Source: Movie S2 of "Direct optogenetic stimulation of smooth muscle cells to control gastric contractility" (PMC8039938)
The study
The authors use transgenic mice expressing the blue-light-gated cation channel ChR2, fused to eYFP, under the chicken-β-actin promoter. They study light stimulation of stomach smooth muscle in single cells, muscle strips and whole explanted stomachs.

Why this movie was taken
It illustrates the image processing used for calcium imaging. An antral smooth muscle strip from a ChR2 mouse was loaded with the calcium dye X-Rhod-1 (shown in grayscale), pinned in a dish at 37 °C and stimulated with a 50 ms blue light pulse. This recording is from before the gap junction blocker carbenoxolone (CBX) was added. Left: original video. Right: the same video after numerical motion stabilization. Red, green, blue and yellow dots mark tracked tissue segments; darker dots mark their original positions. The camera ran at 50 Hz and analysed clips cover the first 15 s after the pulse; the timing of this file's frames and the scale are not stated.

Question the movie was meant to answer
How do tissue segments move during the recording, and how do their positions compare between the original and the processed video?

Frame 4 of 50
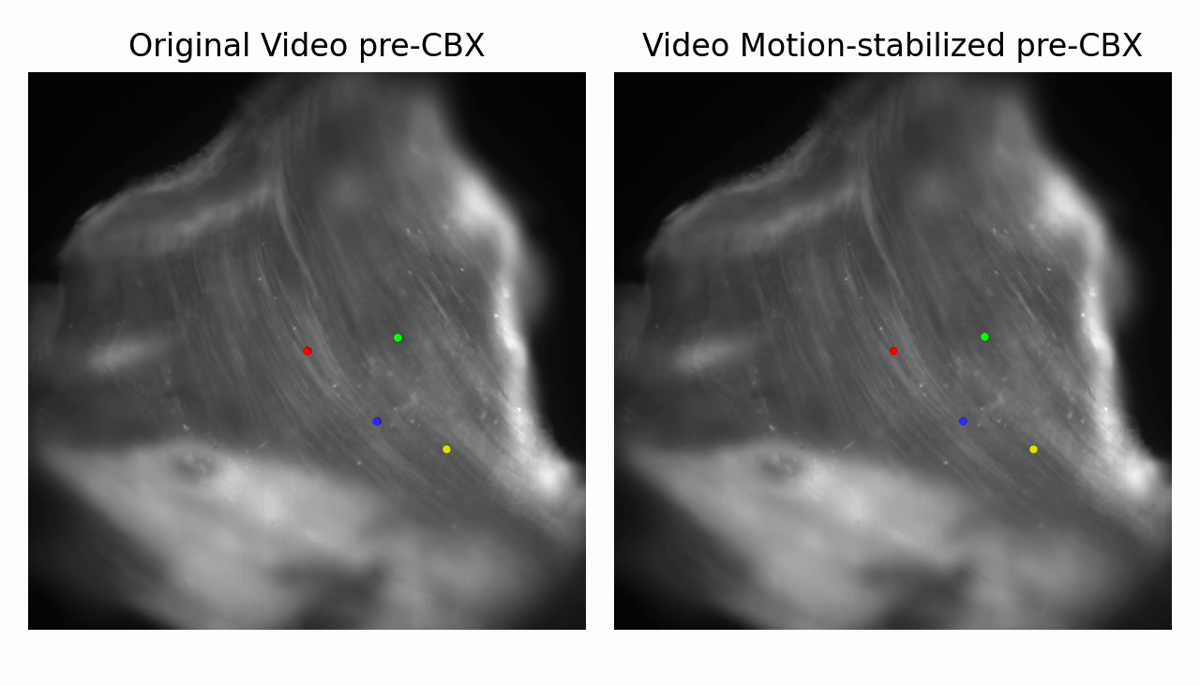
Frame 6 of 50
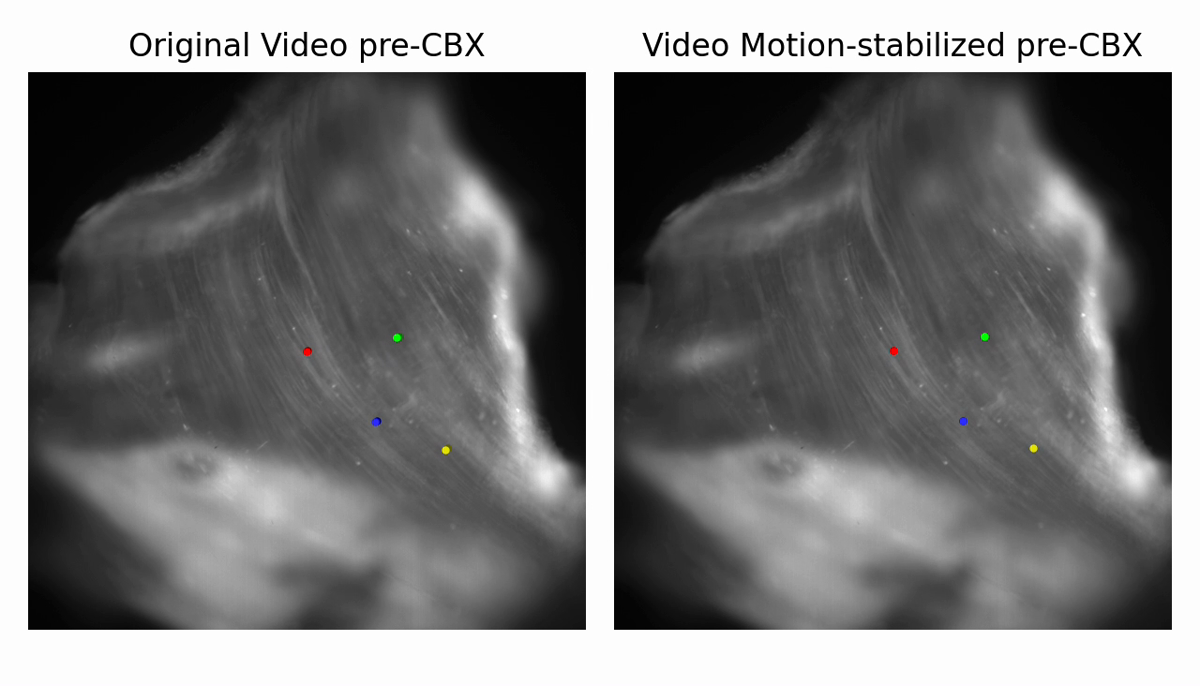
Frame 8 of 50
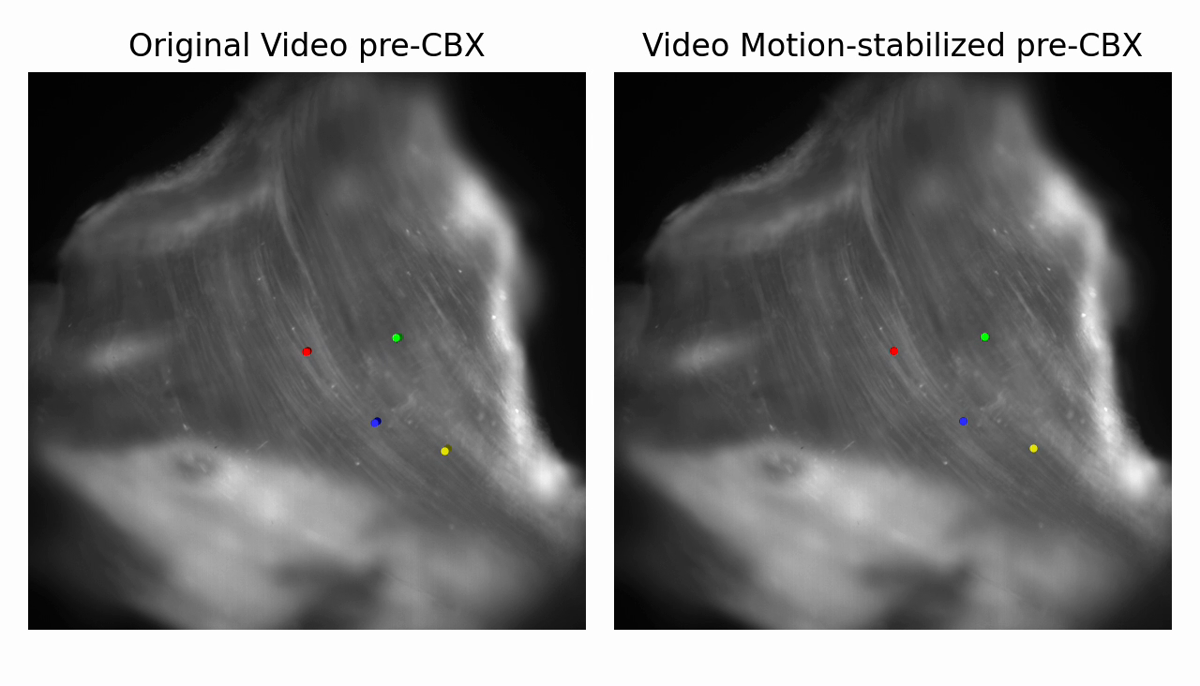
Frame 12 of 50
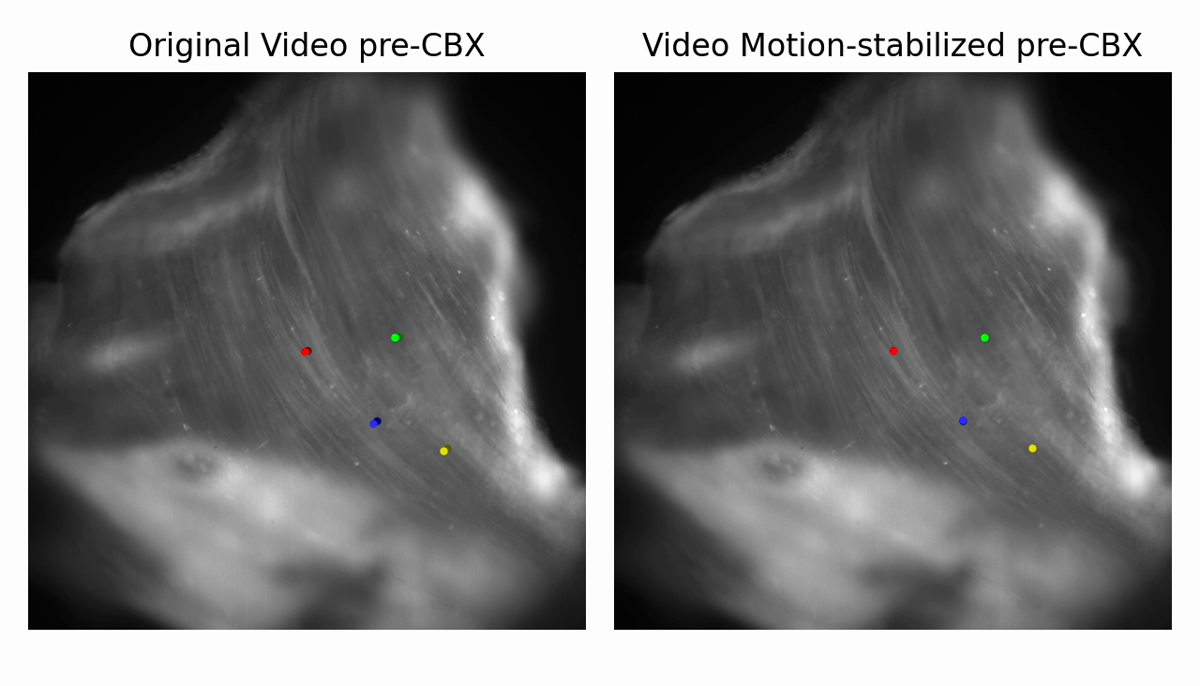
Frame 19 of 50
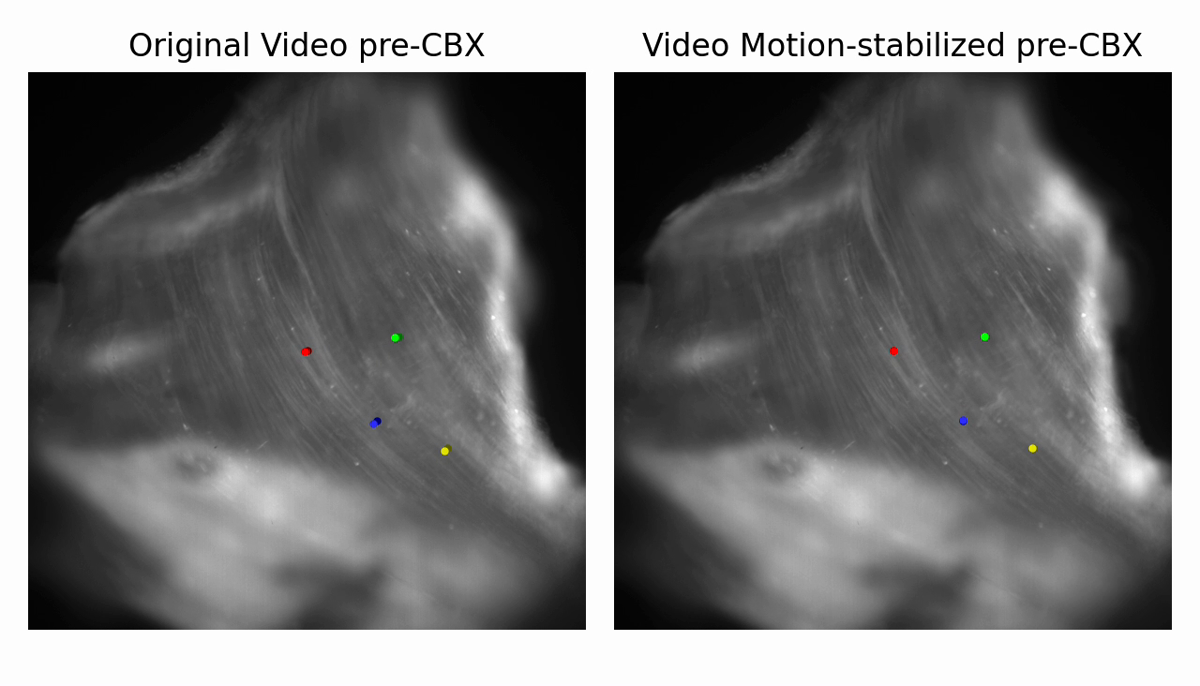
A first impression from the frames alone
The edge keeps about half of its motion after stabilization. The four chosen segments stay within about one tracking step, but by the earlier measurements the margin keeps about half of its motion. This edge borders dark bath, so a small leftover shift can mimic a large calcium change, and this is also where the dye rise seemed strongest. If CBX changes contraction size, the leftover artefact would change too and could look like a drug effect on calcium. The four markers do not test this region.

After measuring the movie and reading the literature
Leftover edge motion, but that edge was excluded
Software meant to hold a twitching stomach muscle strip still leaves about a third of the motion along much of one bright edge, which fakes a brightness change there, but for this strip the authors show the leftover themselves and keep that edge out of their analysis.

First, what could not be tested: no post-CBX movie is public, only one strip is shown, and raw data are not released. So the drug effect, the other strips and the cause of the leftover motion are open.

When this strip of stomach muscle contracts, its bright right edge is pulled inward, further than the centre. In the stabilized video some of that pull remains. Of 28 rows along the edge, 22 keep more than 1 pixel; the median fraction left is 0.33 in the upper part (16 of 19 rows above 1 pixel) and 0.10 in the lower part. 'About half' describes 9 of 28 rows, mainly the middle stretch. Against the reader, the top three rows keep under 0.15 and the lowest four are overshot. Patch tracking gives 0.34-0.61 in 5 of 5 upper and middle patches, 0.16 in 2 of 2 lower ones and 0.04-0.16 in 5 of 5 central ones; it disagrees with edge position at the top. Known test shifts up to 6 pixels were recovered. The four marker dots lie only in the interior.

The leftover does imitate signal. In 20 of 28 rows brightness rises just inside the edge and falls just outside, which a moved edge makes and a calcium rise alone does not. Movie S5, apparently the same strip, shows both signs at the stabilized edge in 100 of 120 frames and in none at the centre, and the order flips as the tissue relaxes. Roll of the edge out of focus probably contributes; that is inference.

The final step, an imitation drug effect, fails for this one strip. Figure S2B outlines the analysed area; it leaves out the bright edge, was chosen for fewest movement artefacts, and sits beside a difference image in which the edge still glows. The Movie S2 legend claims success only centrally. With that outline laid over by hand, 83 of 96 patches keep 0.5 pixel or less; 3 exceed 1 pixel, at the lower border. The high peaks at the outline's right border in Figure S1D are too large for the leftover motion there: about 0.3% expected, 3-6% measured. Mean amplitude was not significantly changed by CBX; time to peak was.

The nearest outside report is uterine muscle imaging, with poorer correction at a curled, out-of-focus edge. Only the pixel numbers here are new. For this strip, the observation meets the reader's own refutation condition: the published analysis area already excludes the edge.

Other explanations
(a) True calcium rise concentrated at the edge. For: dF/F climbs from about 3% to 8% between x380 and x440 where patches at y260-300 move only 0.3-0.7 px, and 8 of 28 rows lack a clear pair, with y360-400 essentially only gaining. Against: paired, reversing signs elsewhere. About 5% as main cause at the margin; a real gradient just inside is possible.
(b) Tracker error at a blurred edge. Against: patch tracking, edge position and TV-L1 flow agree over most of it, and test shifts are recovered. For: disagreement at y130. Under 3%.
(c) Roll or defocus. For: peak falls from about 244 to 218 grey levels at f14 (a check plot). Against as sole cause: the outer half-maximum moves inward. About 40% as a contributor.
(d) Residual reaches the analysed area and makes Figure S1D's hot right border. Against: 0.3-0.45 px there times a gradient of 0.7-0.8 grey levels/px is about 0.3%, against a 3-6% signal. For: 3 of 96 patches above 1 px, but at the lower border, and the overlay is good to about 15 px. About 7%.

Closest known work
PMC8039938 (opened; source): same strip, same edge residual displayed, edge masked; does not give the edge residual in pixels.
PMC4280886 (opened, passages; nearest outside paper): motion-corrected calcium imaging of uterine smooth muscle reports lower quality correction where the tissue edge curled and was out of focus. Same kind of failure; differs in organ, confocal imaging and landmark tracking.
PMC6224482 (opened, passages): heart optical-flow stabilization; synthetic tracking error under 0.5 px inside, over 2 px near the image border. Image border, not tissue edge.
PMC9172765 (opened, passages): GPU Farneback tracking; illumination-related residuals persist. Different cause.
PMC10952556, PMC7264405: search listing only.
Left as new: only the pixel numbers for this strip's edge.

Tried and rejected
My first draft said the whole lower margin is well corrected; the row count showed y320-330 still keep 0.44-0.54 and y370-400 overshoot, so this was narrowed. TV-L1 flow gave a centre residual of 1.2 px, against 0.23 px median by patches; it is biased by brightness change and used only as a map. Small 32-px patches gave unreliable 10-25 px original values at the margin and up to 1.8 px stabilized at weak-texture interior points; 52-px patches were preferred. The out-of-focus bottom patch had ratio 1.76 and was not interpreted. The Figure S2B outline was overlaid from hand-read landmarks (about 15 px uncertainty); figure files were not available to the script. 44 interior grid points were skipped because of the marker dots.

